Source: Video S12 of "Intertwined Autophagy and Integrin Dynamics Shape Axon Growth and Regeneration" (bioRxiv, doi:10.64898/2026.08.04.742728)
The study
The authors culture dorsal root ganglion explants from adult mice carrying a tandem RFP-EGFP-LC3B reporter, label β1 integrin on live axons with a far-red (Alexa 647) antibody, and film autophagic and integrin vesicles in intact axons and in axons cut with a needle.

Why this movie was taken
Videos S9–S12 compare vesicle movement in growth cones of uninjured axons and of axons regenerating 2 h after cutting, for LC3 (RFP) and for β1 integrin (far-red). The file has no fuller caption; by order it is probably β1 integrin 2 h after cutting, but marker and condition are not certain. Single panel, one fluorescence channel in grey, spinning disk confocal, 63× objective, 1 frame per second for 2 min, with a clock in seconds at top left. The polygon with small square handles is the region analysed. Circles and coloured lines are the automated TrackMate overlay; each vesicle track has its own colour. The white bar is unlabelled (10 µm in the matching figure). The curved red line is not explained.

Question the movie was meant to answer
How do labelled vesicles behave within this growth cone over 2 min, and how far does each travel?

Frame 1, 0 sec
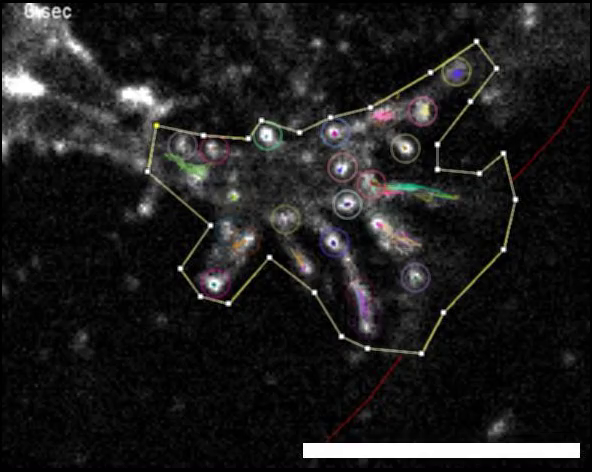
This is the growth cone of an adult sensory axon, a motile ending fed by the axon shaft. In growth cones generally, microtubules carry vesicles through the shaft and into the central domain, while actin bundles support the peripheral fingers and lamella and flow rearward. β1 integrin, which binds laminin-type matrix, cycles between the surface, where it forms adhesions, and endosomes that return it to the membrane or send it for degradation. The signal is probably this integrin, two hours after cutting, though an LC3 label on autophagosomes isn't excluded. The experiment asks how far each labelled structure travels in two minutes, which helps separate transport from local retention.

At the start, the cone is spread, with several projections radiating from a dim centre, and the shaft behind it is much brighter. Discrete puncta lie from the neck to the projections, and some signal is drawn out along the projections, as integrin along actin bundles or in adhesions might be. Live antibody labelling could mark surface clusters as well as endosomes, so not every punctum need be a vesicle. The tracks, apparently drawn in full already, predict mostly confined jitter, with a few paths of roughly 1.5–2 µm if the bar is 10 µm. The longest radial line, about 3 µm, is several shorter tracks of different colours laid end to end, so it need not be one vesicle's journey.

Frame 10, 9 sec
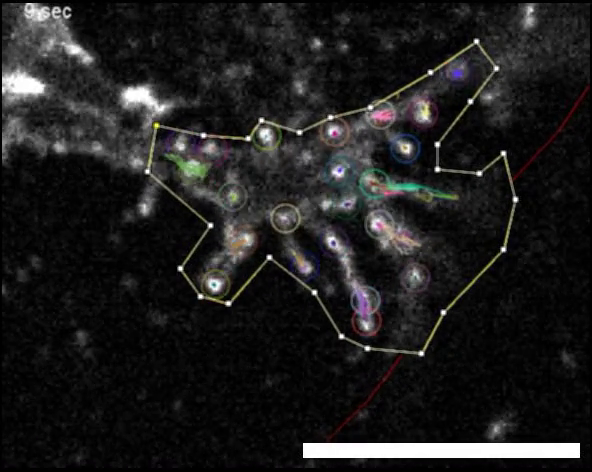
Over these nine seconds the growth cone holds most of its labelled structures in place: puncta at the neck, in the central domain and at projection tips mostly only jitter. That suits adhesions or surface clusters held by the matrix, or vesicles tethered or caught in actin. Nine seconds is too short to exclude pauses between runs.

One central punctum does change. In the last two seconds it dims, and a second spot appears beside it on the neckward side, about 0.8 µm away if the bar is 10 µm. An endosome may have divided, but a neighbour moving into focus would look the same.

In the longest projection, label between the base punctum and the tip becomes more continuous, perhaps because integrin redistributes along its membrane or actin core. No punctum clearly travels its length. Detection shifts between peaks in this elongated signal, so the radial path drawn there may partly reflect relinking, weakening my earlier reading of it as movement.

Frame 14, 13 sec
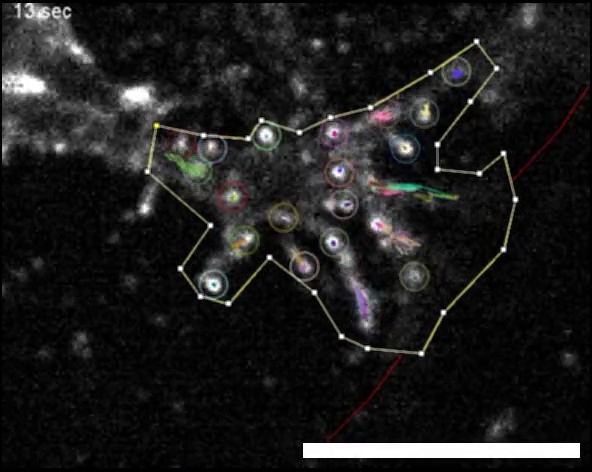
The growth cone still keeps most of its labelled structures in place: over four seconds, the puncta at the neck, in the centre and at the projection bases barely shift, as expected for adhesion clusters or tethered vesicles.

The central pair now argues against the clean endosome division I suggested. The original punctum brightens again, and its neckward partner stays beside it, ending nearer, about 0.5 µm away. Two neighbours changing focus, or one tubulated endosome with two lobes, would fit better.

In the longest projection, label stays spread between base and tip, with a patch becoming distinct just beyond the base punctum in the last two seconds. Integrin may be clustering there, but no punctum is seen travelling in. At the base of the longest drawn path, a punctum fades without moving outward, so it has probably left focus or lost label; any run along that path must come later.

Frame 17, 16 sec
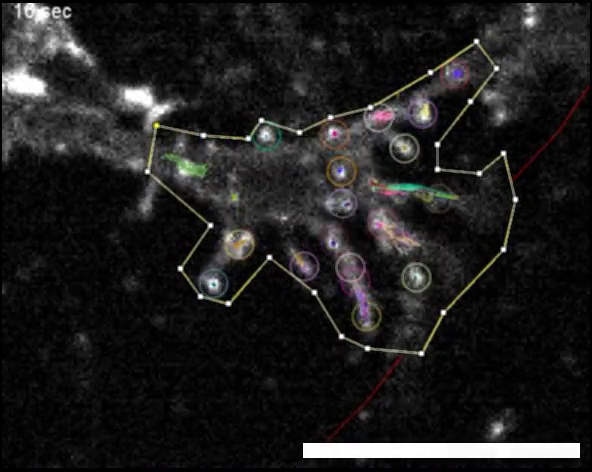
The growth cone still holds most labelled structures in place, but in the last second or two their brightness changes together. Anchored puncta at the margin, in the centre, at a projection tip and at a projection base all lose roughly a sixth to a fifth of their signal at once, while the thin lamella beyond the distal projections and nearby membrane outside the cone brighten. Opposite changes at the same moment point to a shift in the focal plane, or a tilt of the cone through it, and not to bleaching or to cargo leaving. Just before, one punctum near the neck and two beside it also fade without moving. Acidification is a poor explanation, since neither Alexa 647 nor RFP is readily quenched by low pH.

The neck punctum under the broad track shifts about 0.3 µm shaftward if the bar is 10 µm. That is a small excursion along a path already drawn, too short to tell a loose tether from the start of a run.

Along the longest drawn line, detection appears at the inner end and, two seconds later, further out, with no punctum seen crossing between. Fast transport could cover that distance, but separate faint spots, each with its own short track, are likelier.

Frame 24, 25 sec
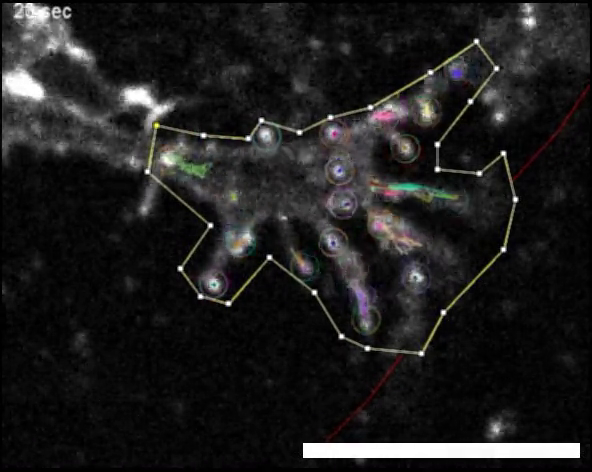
The growth cone now makes its clearest displacement so far. The neck punctum travels shaftward to near the end of its drawn path, about 0.9 µm in five or six seconds if the bar is 10 µm, and over half of that falls within two or three seconds, at roughly 0.3 µm/s. Lamellipodial rearward flow in sensory growth cones has been measured at about 0.08 µm/s [PMC4713067], so actin flow alone is too slow, while dynein runs elsewhere are usually faster. An endosome pulled briefly by dynein against a load or tether would fit. Being near the end of its path, it should soon stop or reverse.

The longest projection meanwhile bulges on its distal side near the base: its label, a single line about 0.45 µm wide before, spreads to about 0.8 µm. A small flap of membrane opening beside the actin core would do this, although the recent change of focus could contribute.

Most other puncta stay put. One central punctum dimmed with the shared change in brightness and partly recovers in place within a few seconds, so it had not left. Along the longest drawn line, detection reappears but no punctum is seen travelling it.

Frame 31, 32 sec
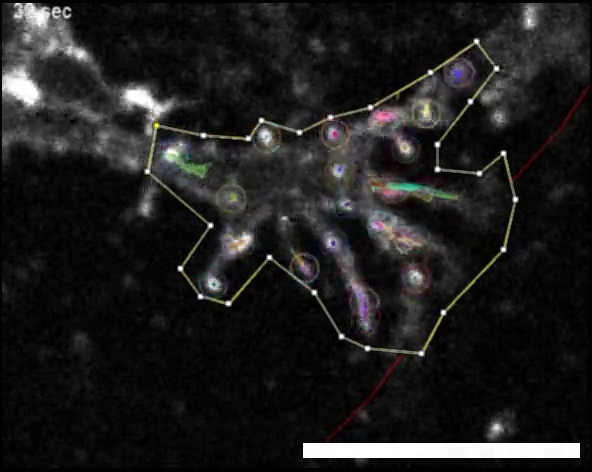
The growth cone keeps nearly all its labelled structures anchored, and the one clear mover has stalled at the shaftward end of its path. The neck punctum edges a further 0.2 µm shaftward in the first second or so if the bar is 10 µm, waits there for about three seconds, and then slips back toward the cone by about the same amount. A run that ends in a pause suits an endosome that has lost its pull or met a tether, and the slight return makes steady rearward actin flow less likely.

The bulge beside the base of the longest projection collapses, and its label returns to a single narrow line. Membrane can therefore open and close along a projection within about fifteen seconds while the puncta at its base and tip stay fixed, as adhesions would.

Along the longest drawn line, faint label is detected at the outer end and a few seconds later near the inner end, the reverse of the earlier order, with no punctum crossing between. This favours separate faint spots.

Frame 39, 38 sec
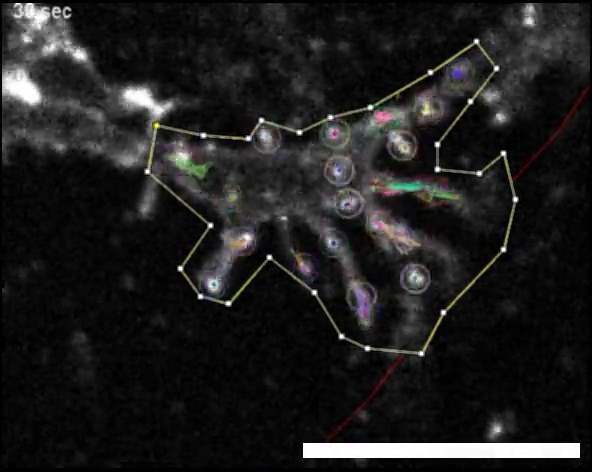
The growth cone now carries its neck punctum slowly back toward the central domain. The punctum creeps about 0.15 µm over the first seven seconds, then gains a further 0.2 µm or so in the last, about 0.4 µm in all if the bar is 10 µm. At roughly 0.05 µm/s this is much slower than its shaftward run and in the opposite sense, so rearward actin flow cannot explain both. A slack tether drawing the endosome back, or a plus-end motor working against resistance, would fit.

Further out, the punctum partway along the marginal projection shifts by about 0.5 µm in a single step near 34 s and stays there. Two neighbouring sites exchanging brightness would look the same as a jump. Other puncta at the projection bases and tips stay put, as expected for adhesion clusters or anchored vesicles, and one member of the central pair brightens without shifting, which suits focus or signal changes better than transport.

Along the longest drawn line, detection again passes from inner to outer end with no punctum crossing, so separate faint spots remain likely.

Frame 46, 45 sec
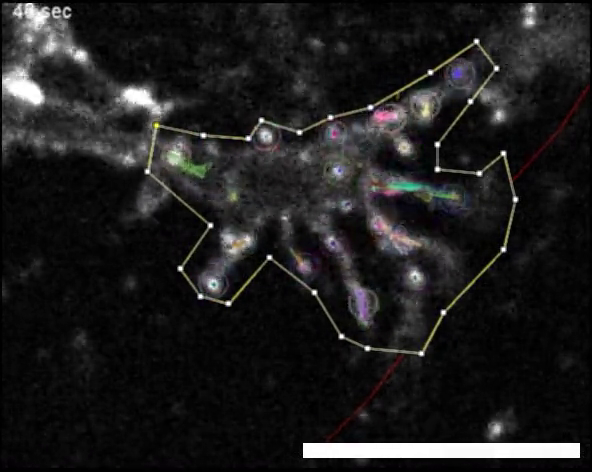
The growth cone lets its neck punctum slide back toward the shaft in one sudden step. For four or five seconds the punctum holds and extends its coneward gain, with a brief sideways excursion off the path, then in about one second it drops about 0.45 µm shaftward if the bar is 10 µm, returning close to where it stalled earlier before starting coneward again. Because the coneward position was held for several seconds, that reversal was genuine. Slow advance followed by a fast slip looks like an endosome losing a contest, either a plus-end motor letting go while dynein or a stretched tether pulls it back, or a change of filament.

The faint punctum on the neckward side of the central domain is detected again in place for about five seconds, then lost, while one member of the central pair weakens by about a quarter without moving. Reversible focus or signal changes explain this better than departure.

Along the longest drawn line, detection passes from inner to outer end within about one second. Covering that distance would require roughly 3 µm/s, near the upper limit of fast axonal transport elsewhere, and no punctum is seen crossing, so separate faint spots remain likelier.

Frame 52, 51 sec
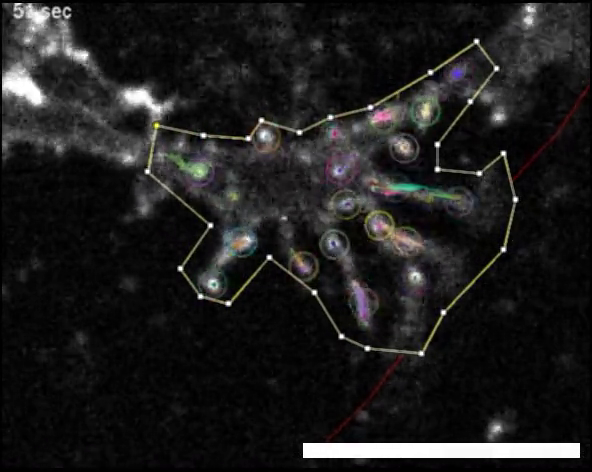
The growth cone now moves its neck punctum back toward the central domain, retracing the path it took shaftward. The punctum advances about 0.6 µm in the first two seconds if the bar is 10 µm, barely moves for the next few, then advances again, for about 1 µm in six seconds. Because it is caught at intermediate positions, this is movement and not two fixed spots alternating. Repeated reversal along one path suits an endosome pulled by opposing dynein and kinesin on a microtubule; vesicles carrying both motors show such runs, pauses and reversals in a purified system [PMC10662051]. It argues against steady rearward actin flow, though elastic recoil of a tether remains possible. The back-and-forth nearly cancels, so the cargo is retained at the neck.

Puncta at the projection tips and in the centre mostly stay put. Along the longest drawn line, detection again jumps outward with no punctum seen crossing.

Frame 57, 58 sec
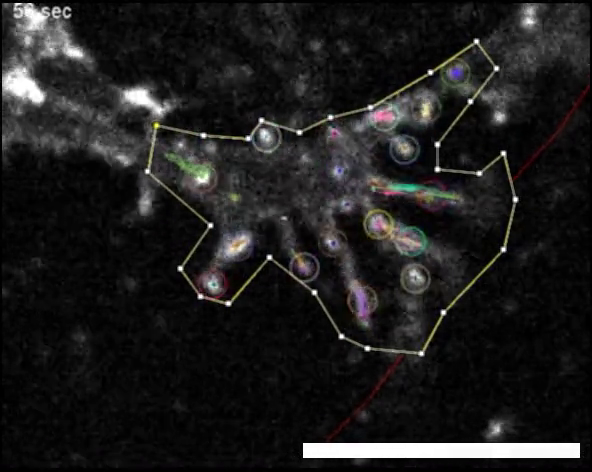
The growth cone has stopped returning its neck punctum toward the central domain. Over about five seconds (the frame's clock appears to read 56), the punctum stays near the coneward end of its path, drifting no more than about 0.2 µm if the bar is 10 µm. It has now paused near both ends, which suits an endosome pulled back and forth by opposing motors within a short range, or one held on a tether. Either would retain cargo at the neck.

Three puncta at the distal edge of the central domain drop in and out of detection without moving, although their brightness changes by only about a tenth. They lie close to the detection threshold, so an interrupted track here does not mean a vesicle has left. In the short projection nearest the neck, the base punctum brightens while label toward the tip weakens, perhaps integrin gathering at the base.

Along the longest drawn line, detection is mostly absent for about four seconds, then appears partway along. Still no punctum is seen travelling.

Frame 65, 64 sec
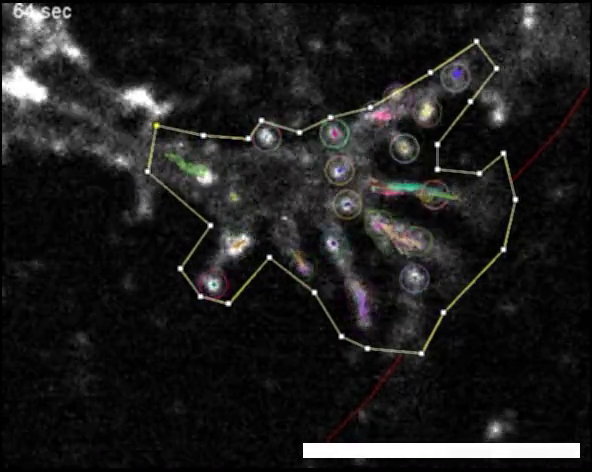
The growth cone still retains its labelled structures, and its neck punctum stays paused at the coneward end of its path. Over about eight seconds by the clock it creeps at most 0.2 µm further toward the cone if the bar is 10 µm. With no return run so far, this is a longer pause than elastic recoil would require, but neither opposing motors nor a tether is excluded.

All three puncta at the distal edge of the central domain are detected again exactly where they were, and one of them, in the central pair, brightens by about a quarter. Recovery in place supports anchored structures, perhaps adhesion clusters or docked endosomes, over departure or bleaching.

The short middle projection, beside the longest one, begins to open: its thin line of label separates into two faint edges around a dimmer middle, while its tip punctum stays fixed. Surface label on a widening fold of membrane would look like this. In the projection nearest the neck, base and tip puncta both remain distinct, so the gathering of integrin at the base I suggested isn't supported.

Along the longest drawn line, detection recurs mostly in the outer half, with no punctum travelling between spots.

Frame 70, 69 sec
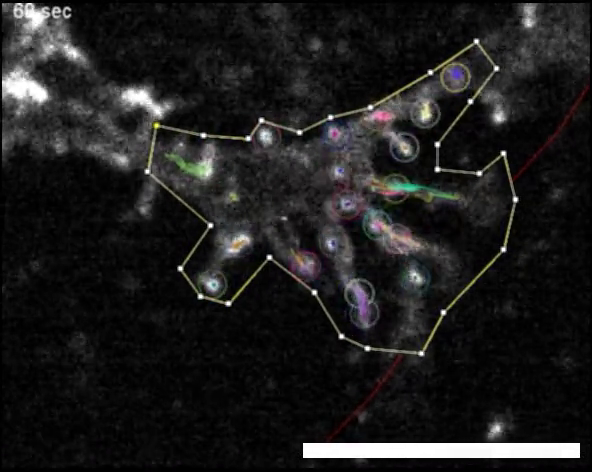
The growth cone keeps its structures anchored while label changes in two projections. In the short middle projection the tip punctum roughly doubles in brightness over the last three seconds, and the two edges behind it stand further apart, about 0.9 µm if the bar is 10 µm. Integrin may be gathering at the tip as the membrane there widens. The base of the longest projection also begins to broaden.

The paused neck punctum makes no lasting run. Over the last two to three seconds it gains a dimmer extension across the neck, off the drawn path, reaching about 0.7 µm, to just where a fixed neighbouring punctum has sat since the start. Two structures blurring together is therefore likelier than a tubule growing from an endosome, though brief contact between them is possible. At the distal side, one punctum likewise gains a short tail toward its neighbour at the cone margin while its head stays still, as integrin along membrane between two adhesions might.

Along the longest drawn line, inner and outer spots are detected in the same second, the strongest sign yet that these are separate structures.

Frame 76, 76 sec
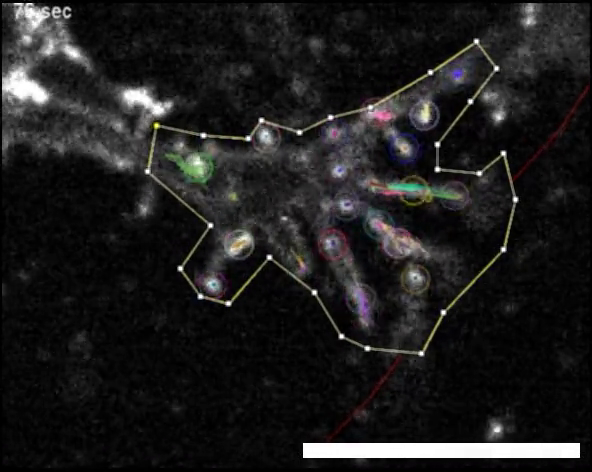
The growth cone sends a bright patch inward along the short middle projection. The tip, which had just brightened, dims again, and the patch appears successively nearer the base, about 1.4 µm in five or six seconds if the bar is 10 µm. At roughly 0.25 µm/s this is about three times the lamellipodial rearward flow measured in sensory growth cones [PMC4713067], so an integrin-bearing vesicle or membrane cluster drawn in by a motor is possible. The patch is diffuse and runs along one edge of an opening projection, so a travelling fold of labelled membrane could also produce it.

The longest projection opens too: its single line of label splits into two edges around a dimmer middle and reaches about 0.8 µm across, from about 0.45 µm, while the base punctum stays fixed. Two bright edges are what a thin optical slice through surface-labelled membrane would show.

The neck punctum, held for about 20 seconds near the coneward end of its path, shifts about 0.35 µm shaftward in the last two seconds, a step still too small to call a run. Its extension disappears early while the fixed neighbour remains, as expected for two separate structures. Along the longest drawn line, middle and outer spots are detected together.

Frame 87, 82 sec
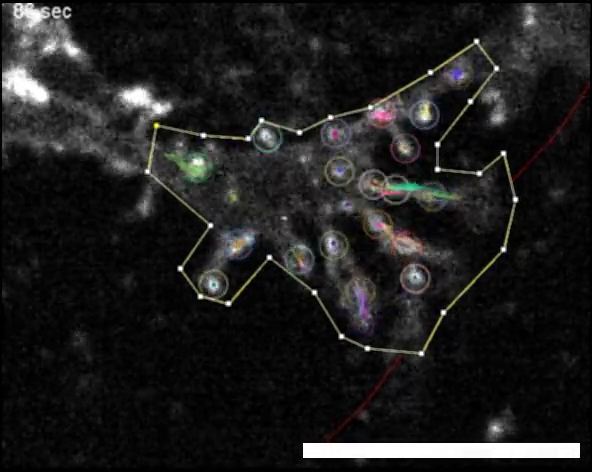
The growth cone widens its longest projection further. Over these eleven seconds (the frame's clock appears to read 86), the two labelled edges move apart to about 1 µm if the bar is 10 µm, more than twice the original width, with a dim interior between them. At a few hundredths of a micrometre per second this is at or below the 0.03–0.1 µm/s reported for the lamellipodial edge in sensory growth cones [PMC4713067], so slow actin-driven spreading of a membrane veil fits, as does swelling of the projection. In the short middle projection, label gathers about 0.6 µm inside the tip and stays there for the last few seconds.

The neck punctum does not continue shaftward. It returns about 0.2 µm toward the cone within a few seconds, then hovers and drifts back, so the last step was a brief excursion.

Along the longest drawn line, inner, middle and outer spots are detected in the same second, more than once. One vesicle cannot be in three places, so several structures or a beaded stretch of label lie here. In the last two seconds the outer detections sit about 0.5–0.9 µm nearer the centre, more likely peaks shifting within continuous label than transport. The outer member of the central pair fades in place.

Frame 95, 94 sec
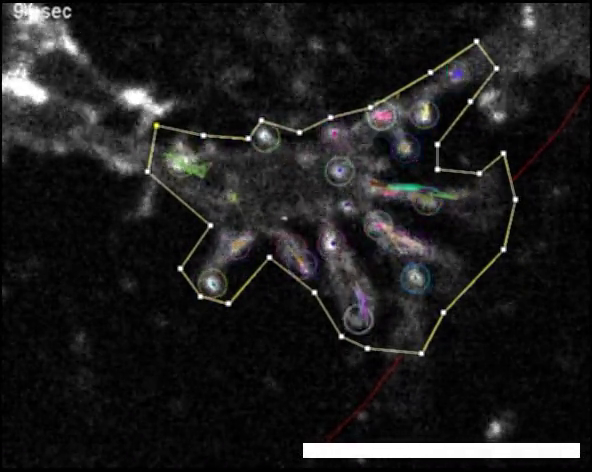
The growth cone moves its neck punctum shaftward once more. Over these eight seconds by the clock, it drifts slowly and then faster toward the end, about 0.5 µm in all if the bar is 10 µm. Repeated back-and-forth along one short line favours an endosome pulled by opposing dynein and kinesin, though a slack tether remains possible. Either way, its travel largely cancels and the cargo stays at the neck.

The longest projection stays open, now up to about 1.2 µm across midway, with two labelled edges around a dimmer middle and a fixed, brighter base punctum. The short middle projection is meanwhile closing, its edges drawing back together. Since neighbours open and close at different times while their puncta stay sharp, this looks like local membrane movement and not a shared change of focus. Label confined to the edges suits surface integrin better than vesicles, so a tip detection in the last second probably reflects a shifting peak in the membrane.

Most other puncta stay anchored. Along the longest drawn line, detection still changes between spots, with none seen crossing.

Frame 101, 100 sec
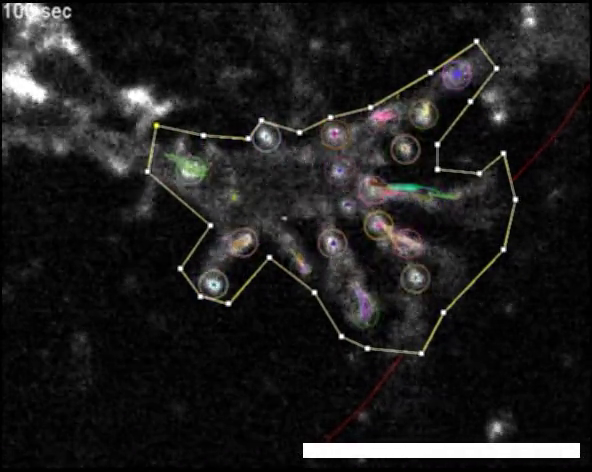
The growth cone sends its neck punctum back toward the central domain, reversing the shaftward shift it had just made. The punctum covers about 0.4 µm in the first three seconds if the bar is 10 µm, passing through intermediate positions, then holds with only jitter. Another reversal along the same short line further supports an endosome pulled by opposing dynein and kinesin, though a slack tether isn't excluded. It still gains no lasting distance, so the neck retains it.

The longest projection is at its widest, about 1.3 µm across near 98–99 s, nearly three times its starting width, and its two labelled edges remain distinct around a dim middle. Base and tip keep their positions, so the projection spreads sideways without advancing.

The other structures stay largely anchored. In the projection nearest the neck, base label becomes brighter and more compact while the tip punctum stays put; an earlier brightening at this base did not last.

Along the longest drawn line, the inner spot brightens, and inner and outer spots are again detected together, so separate structures remain the better reading.

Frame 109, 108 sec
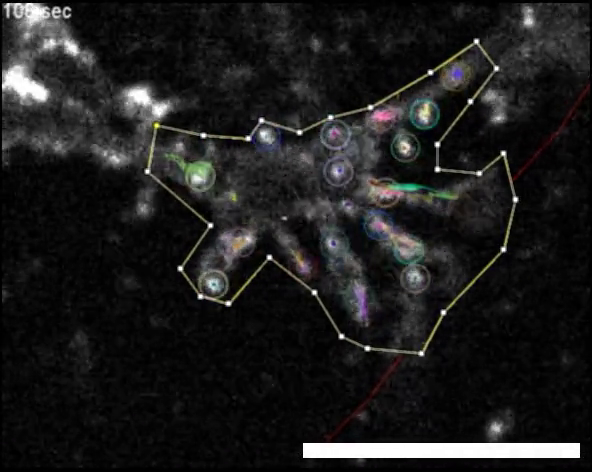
The growth cone holds its neck punctum partway along its path, on the coneward side, for most of these eight seconds, with only jitter. In the last second the punctum shifts about 0.2–0.3 µm further toward the cone, if the bar is 10 µm. A pause broken by a sudden step suits an endosome intermittently pulled by a plus-end motor such as kinesin, or slipping on a tether, but one late step could still be jitter.

In the projection nearest the neck, the compact base label spreads out and weakens again, and the label between base and tip broadens while the tip stays fixed. This projection may be starting to open sideways as its neighbours did. The longest projection remains broad, about 1 µm, but its middle is less empty and its base punctum weakens in place, with no punctum seen leaving. Integrin spread over moving membrane fits this better than vesicle export.

Along the longest drawn line, outer detection stops while inner detection persists, again with no crossing. Most other puncta stay anchored, as adhesion clusters or docked vesicles would.

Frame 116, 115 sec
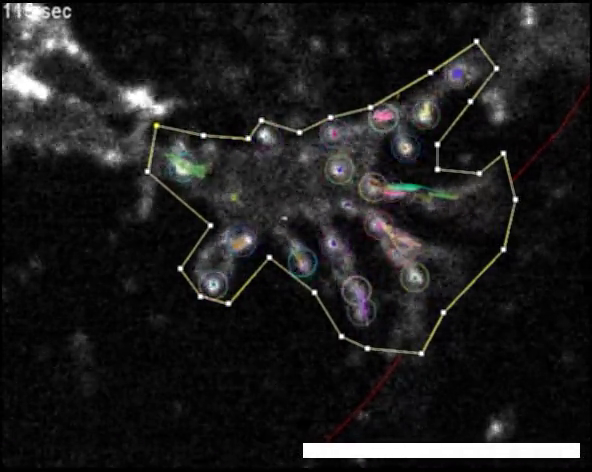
The growth cone opens the projection nearest its neck. The label between base and tip separates into two curved edges around a dark middle, about 1.3 µm across if the bar is 10 µm, while the base punctum sharpens and the tip punctum stays exactly where it was. This is the third projection to do so, after the short middle and longest ones, and the longest is meanwhile narrowing toward about 0.7–0.9 µm. The cone therefore seems to spread and withdraw membrane between fixed attachment points one projection at a time. Surface integrin outlining a veil or swollen projection explains the edges better than vesicle traffic does.

The growth cone also carries its neck punctum shaftward again, undoing the coneward step seen just before. The punctum shifts partway over about two seconds, lingers, and ends about 0.6 µm nearer the shaft. Another reversal along the same short line best fits an endosome pulled alternately by dynein and kinesin, though a slack tether remains possible. Either way, its excursions largely cancel.

On the longest drawn line, detection alternates between two inner positions about 0.4–0.5 µm apart, fitting neighbouring structures better than transport.

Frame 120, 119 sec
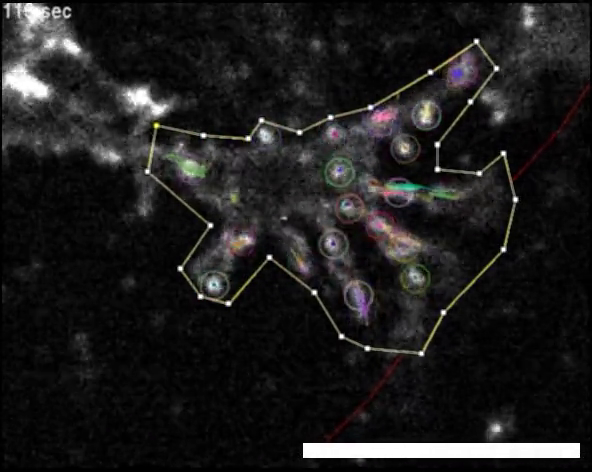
The growth cone ends the two minutes still holding its cargo. The neck punctum moves a further 0.25 µm shaftward in the first second, waits there briefly, and then returns about 0.5 µm toward the cone over the last two seconds if the bar is 10 µm, dimmer at the end. It is caught midway one second before the last frame, so this is another genuine reversal, fitting an endosome pulled by opposing motors or held on a slack tether.

The projection nearest the neck is still open, its labelled edges bowed around a dark middle between fixed base and tip. Along the longest drawn line, inner and middle spots are again detected together, as separate structures would be.

Over two minutes, then, the neck punctum was the main traveller, ranging over about 1.6 µm with little net gain, and one patch ran inward along the short middle projection. Most other structures stayed anchored, as integrin adhesions or docked endosomes would, while the membrane between them opened and closed. This movie alone cannot tell adhesions from endosomes.

